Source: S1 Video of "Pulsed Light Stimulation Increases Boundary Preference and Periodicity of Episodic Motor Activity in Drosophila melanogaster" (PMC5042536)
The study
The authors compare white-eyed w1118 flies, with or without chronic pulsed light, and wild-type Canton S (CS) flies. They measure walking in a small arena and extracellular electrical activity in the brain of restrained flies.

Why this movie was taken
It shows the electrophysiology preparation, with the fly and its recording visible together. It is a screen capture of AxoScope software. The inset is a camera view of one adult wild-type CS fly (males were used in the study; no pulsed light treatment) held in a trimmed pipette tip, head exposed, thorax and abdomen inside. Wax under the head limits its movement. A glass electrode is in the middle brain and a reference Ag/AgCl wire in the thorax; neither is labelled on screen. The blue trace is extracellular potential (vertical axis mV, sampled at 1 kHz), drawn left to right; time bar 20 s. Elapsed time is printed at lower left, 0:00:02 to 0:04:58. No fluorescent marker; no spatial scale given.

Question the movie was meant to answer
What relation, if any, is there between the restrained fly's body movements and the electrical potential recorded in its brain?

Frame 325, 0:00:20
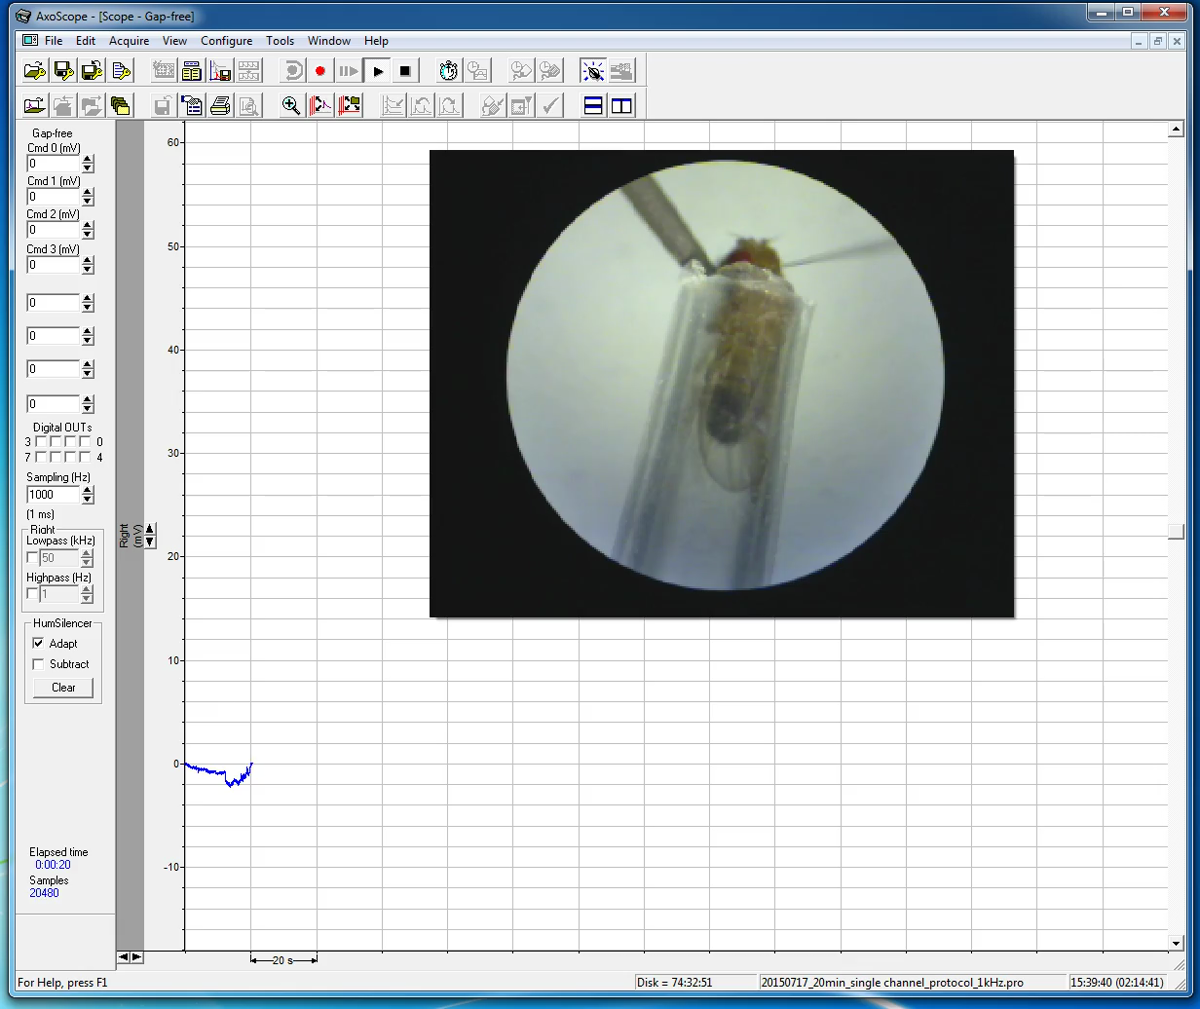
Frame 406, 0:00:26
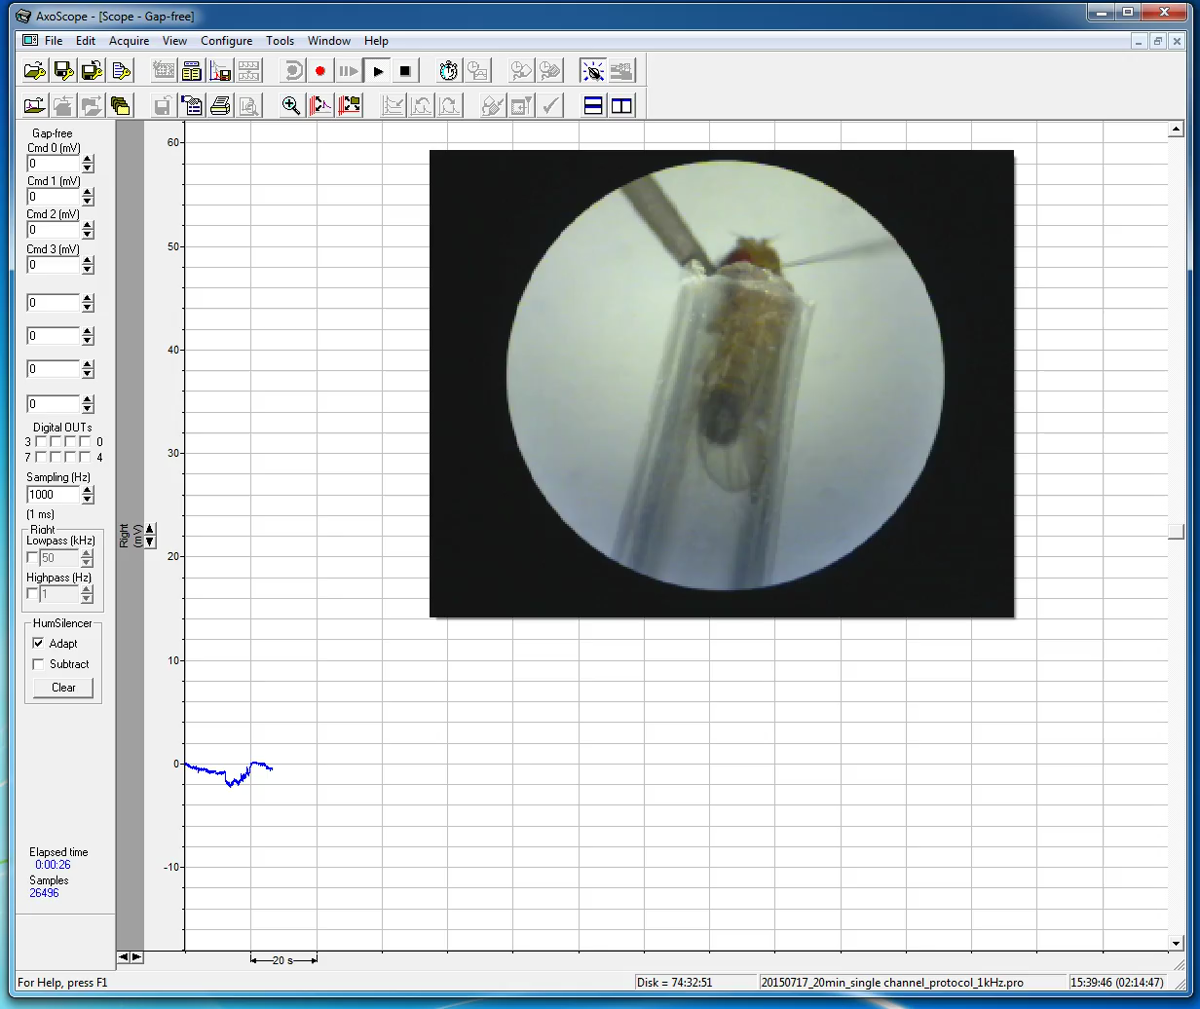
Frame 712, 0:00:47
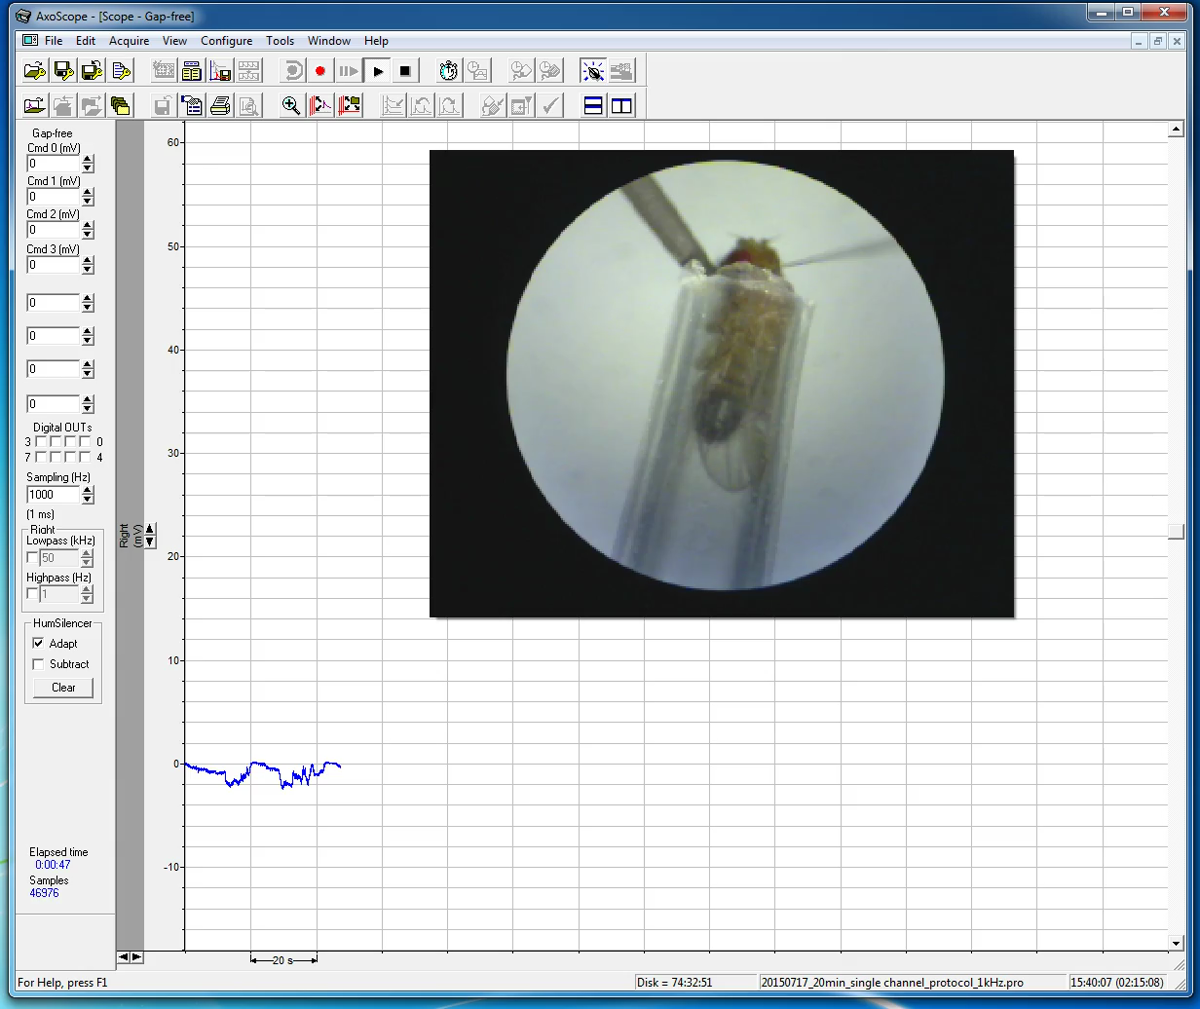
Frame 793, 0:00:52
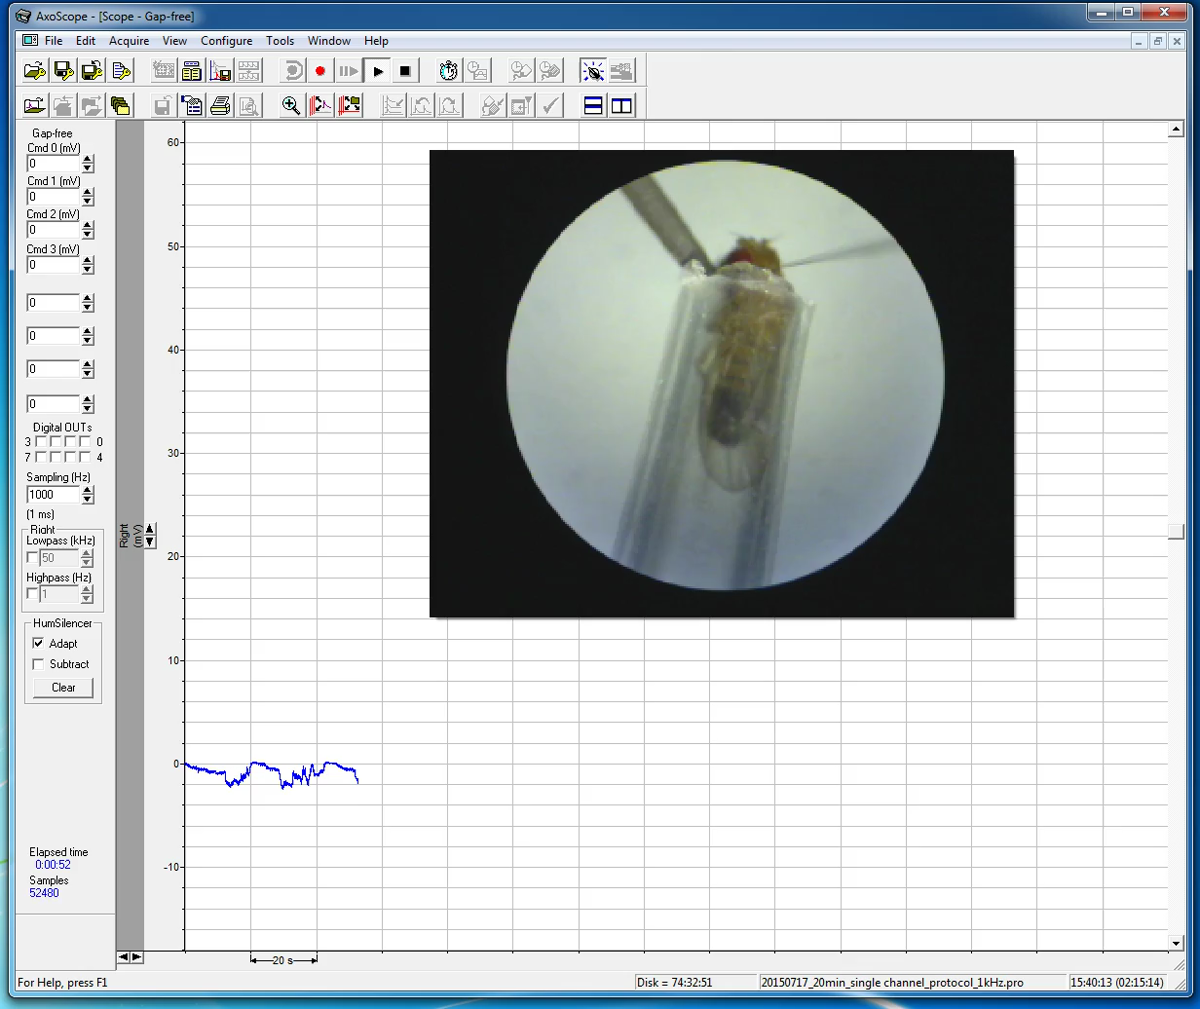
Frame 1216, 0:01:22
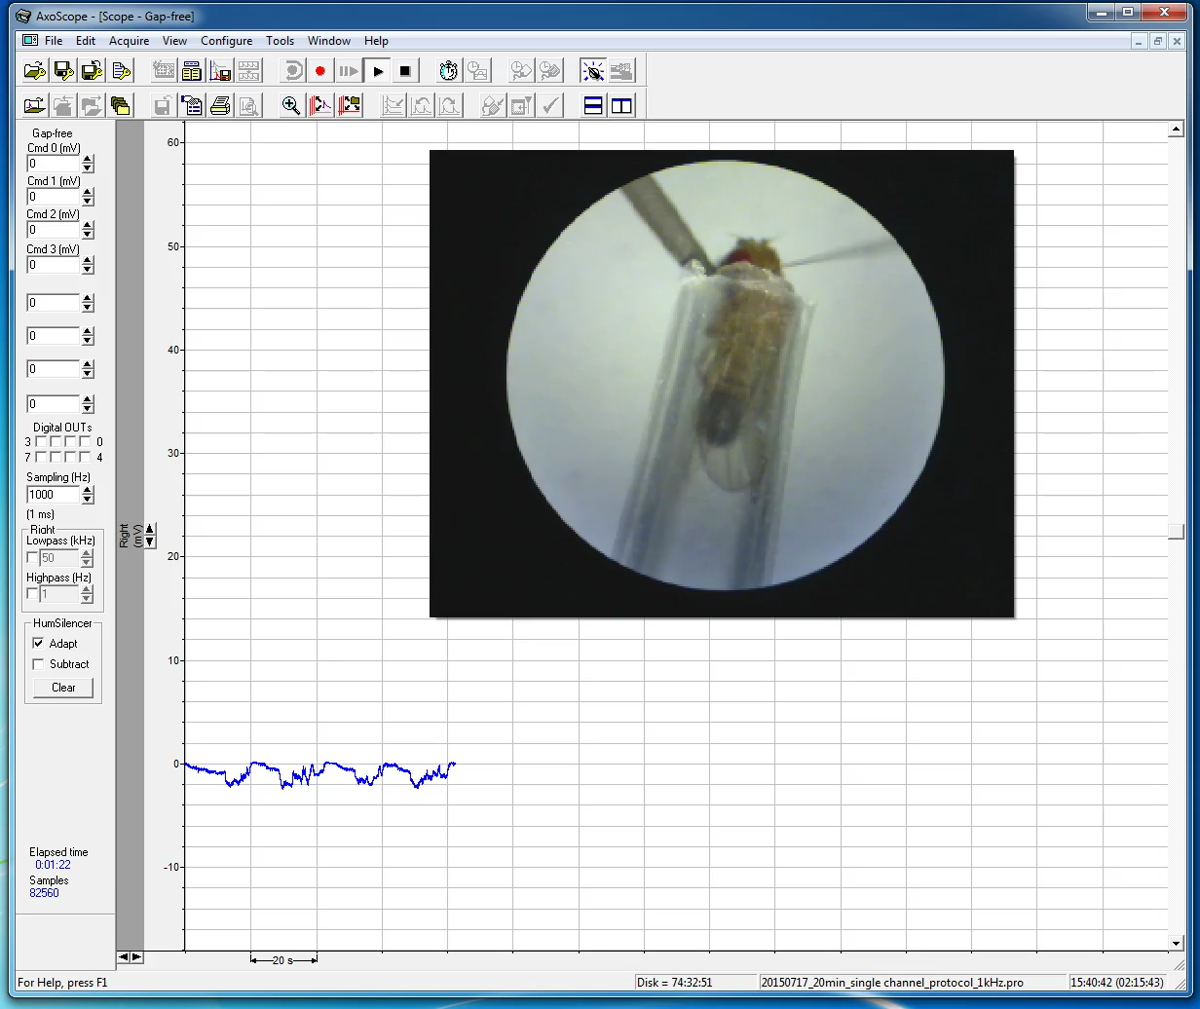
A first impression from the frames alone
Struggling is episodic and roughly rhythmic, with one bout about every 24 s. Seen: falls near 12, 28, 52, 69, 92, 124, 151, 182, 204, 220, 250 and 278 s give intervals of about 16-32 s without lasting slowing. No timed stimulus is visible or described for this fly. Inference: a slow intrinsic oscillator in arousal or motor circuits could set the rhythm. So could a respiratory (CO2 or O2) cycle or a build-up of restraint feedback. The tens-of-seconds scale is much slower than limb or abdominal motor patterns.

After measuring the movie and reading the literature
Restrained fly struggles about every 24 seconds
One wild-type fly held in a pipette tip struggled in 12 separate bouts over five minutes, starting on average every 24 seconds but irregularly (16 to 32 s apart); the paper already reports and measures this slow alternation.

What cannot be settled comes first. One fly and twelve bouts cannot show an oscillator. The autocorrelation peaks (0.24-0.29 at 23-24 s) fall below the 0.3 the authors require to call a recording rhythmic, and the peak for movement on/off does not beat surrogates with random quiet times (P = 0.09). Longer recordings, gas measurements and other flies are not in this file.

The bouts themselves are real. Frame differencing over the abdomen gives twelve episodes of struggling against a flat background. Onsets run from 13 to 277.5 s, with 11 intervals of 16 to 32.5 s, mean 24.0 s, CV 0.25; the fly is active for about 12 s and quiet for about 12 s. The brain trace, digitised separately, gives 12 of 12 matching onsets within about a second. Bout ends agree in 9 of 12; in three the voltage recovers 4-5 s earlier or later. There is no significant slowing (P = 0.26).

Spacing is looser than a clock and probably tighter than chance. Quiet periods are more uniform than a memoryless process predicts in most of 20 settings (P from <0.001 to 0.13). Bout length does not predict the following rest, or the reverse, with little power. The resting potential drifts downward but reaches no fixed level before a bout. Detrended camera brightness shows no 24 s cycle, although an injected cycle of 0.1 grey level would have been found. Vibration was not measured.

The source paper is about this rhythm. Its title names it; the Results give a period of about 19 s in Canton S flies and cite this movie. All six Canton S traces in Fig 3A alternate in this way. Fig 5 and its text report 14 of 15 Canton S flies rhythmic at 18.8 +/- 2.7 s, none of 19 w1118, and dependence on genetic background. So autocorrelation across flies, mutants and light-treated flies, most of the first reader's proposed check, was done. Carbon dioxide measurement, altered gases and a randomised-interval test were not. This fly's 24 s mean is about two SDs above the published Canton S mean, though the top trace of Fig 3A looks as slow.

Later work, PMC9840979, describes alternating flailing and immobility in restrained flies, quiet periods most often 5 to 20 s, which fits the quiet times here.

Seen: twelve loosely spaced bouts tied to brain voltage in one fly. Untested: what sets the interval. The finding belongs to the source paper; interest is low.

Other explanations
1. Near-memoryless switching plus bout duration. For: surrogate P = 0.09; significance lost in some settings with a 6 s dead time. Against: quiet-time CV 0.24-0.40; 14/15 CS flies rhythmic by the paper's measure. About 0.2 for this fly.
2. Recovery, fatigue or restraint feedback. Against: bout length does not predict next rest (r = 0.13) nor rest the next bout (r = -0.18), but n = 11 has little power. About 0.25.
3. Respiratory or circulatory pacing. Nothing in the movie tests it. About 0.08.
4. External light or vibration. Light-treated flies in this study had a 20 s cycle, but this fly was not treated and recording was under regular light. Detrended camera brightness has no peak at 20-28 s in either background box; an injected 24 s sine of 0.1 grey level (out of about 158) would have given 0.55-0.57. A change at bout onset was +0.016 +/- 0.007 (left, 7 of 12 up) and -0.007 +/- 0.009 (right, 6 of 12 up): tiny and of opposite sign. Camera auto-exposure could hide light changes, and vibration was not measured. About 0.03.
5. Display or splicing artefact: trace and camera agree on 12 of 12 onsets. <0.02.

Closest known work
PMC5042536 (source, opened): nearest; same movie and same rhythm, with period, prevalence and genetics. Left over here: bout-by-bout timing for this one fly and a memoryless comparison, which is inconclusive; nothing new in kind.
PMC9840979 (opened): restrained flies alternate flailing and immobility over 300 s, inactivity most often 5-20 s, affected by nerve-cord serotonin; our quiet times (8-18.5 s) fall in that range. No periodicity claimed in the passages read; alternation also seen in w1118.
PMC10495430 (opened, passages): suspended flies flail 12% of the time with brainwide activity tied to it; no 20 s rhythm in passages read.
PMC8694699 (abstract only): nested grooming rhythms, about 2 s per bout. PMC3281125 (abstract only): long-tailed rest bouts in freely moving flies. PMC2944847 (abstract only): mosquito heart and abdominal contractions, a lead only.

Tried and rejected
Clock-like pacing: not supported (CV 0.25, autocorrelation below 0.3, surrogate P = 0.09). Slowing across the movie: not significant (P = 0.26). Bout length predicting next rest, or the reverse: no correlation. Fixed voltage trigger: fitted slopes at rest were negative in 11 of 11 quiet phases, but pre-onset values range from -0.42 to -0.96 mV, and the last quiet phase is contaminated by late voltage recovery. Illumination at 24 s: my first brightness test was not detrended and was dominated by slow drift; the detrended repeat with injected positive controls found no such peak. Thorax and head boxes were noisier because of compression flicker, so the abdomen was used. Two searches for a respiratory or circulatory rhythm in Drosophila at this period found nothing direct.

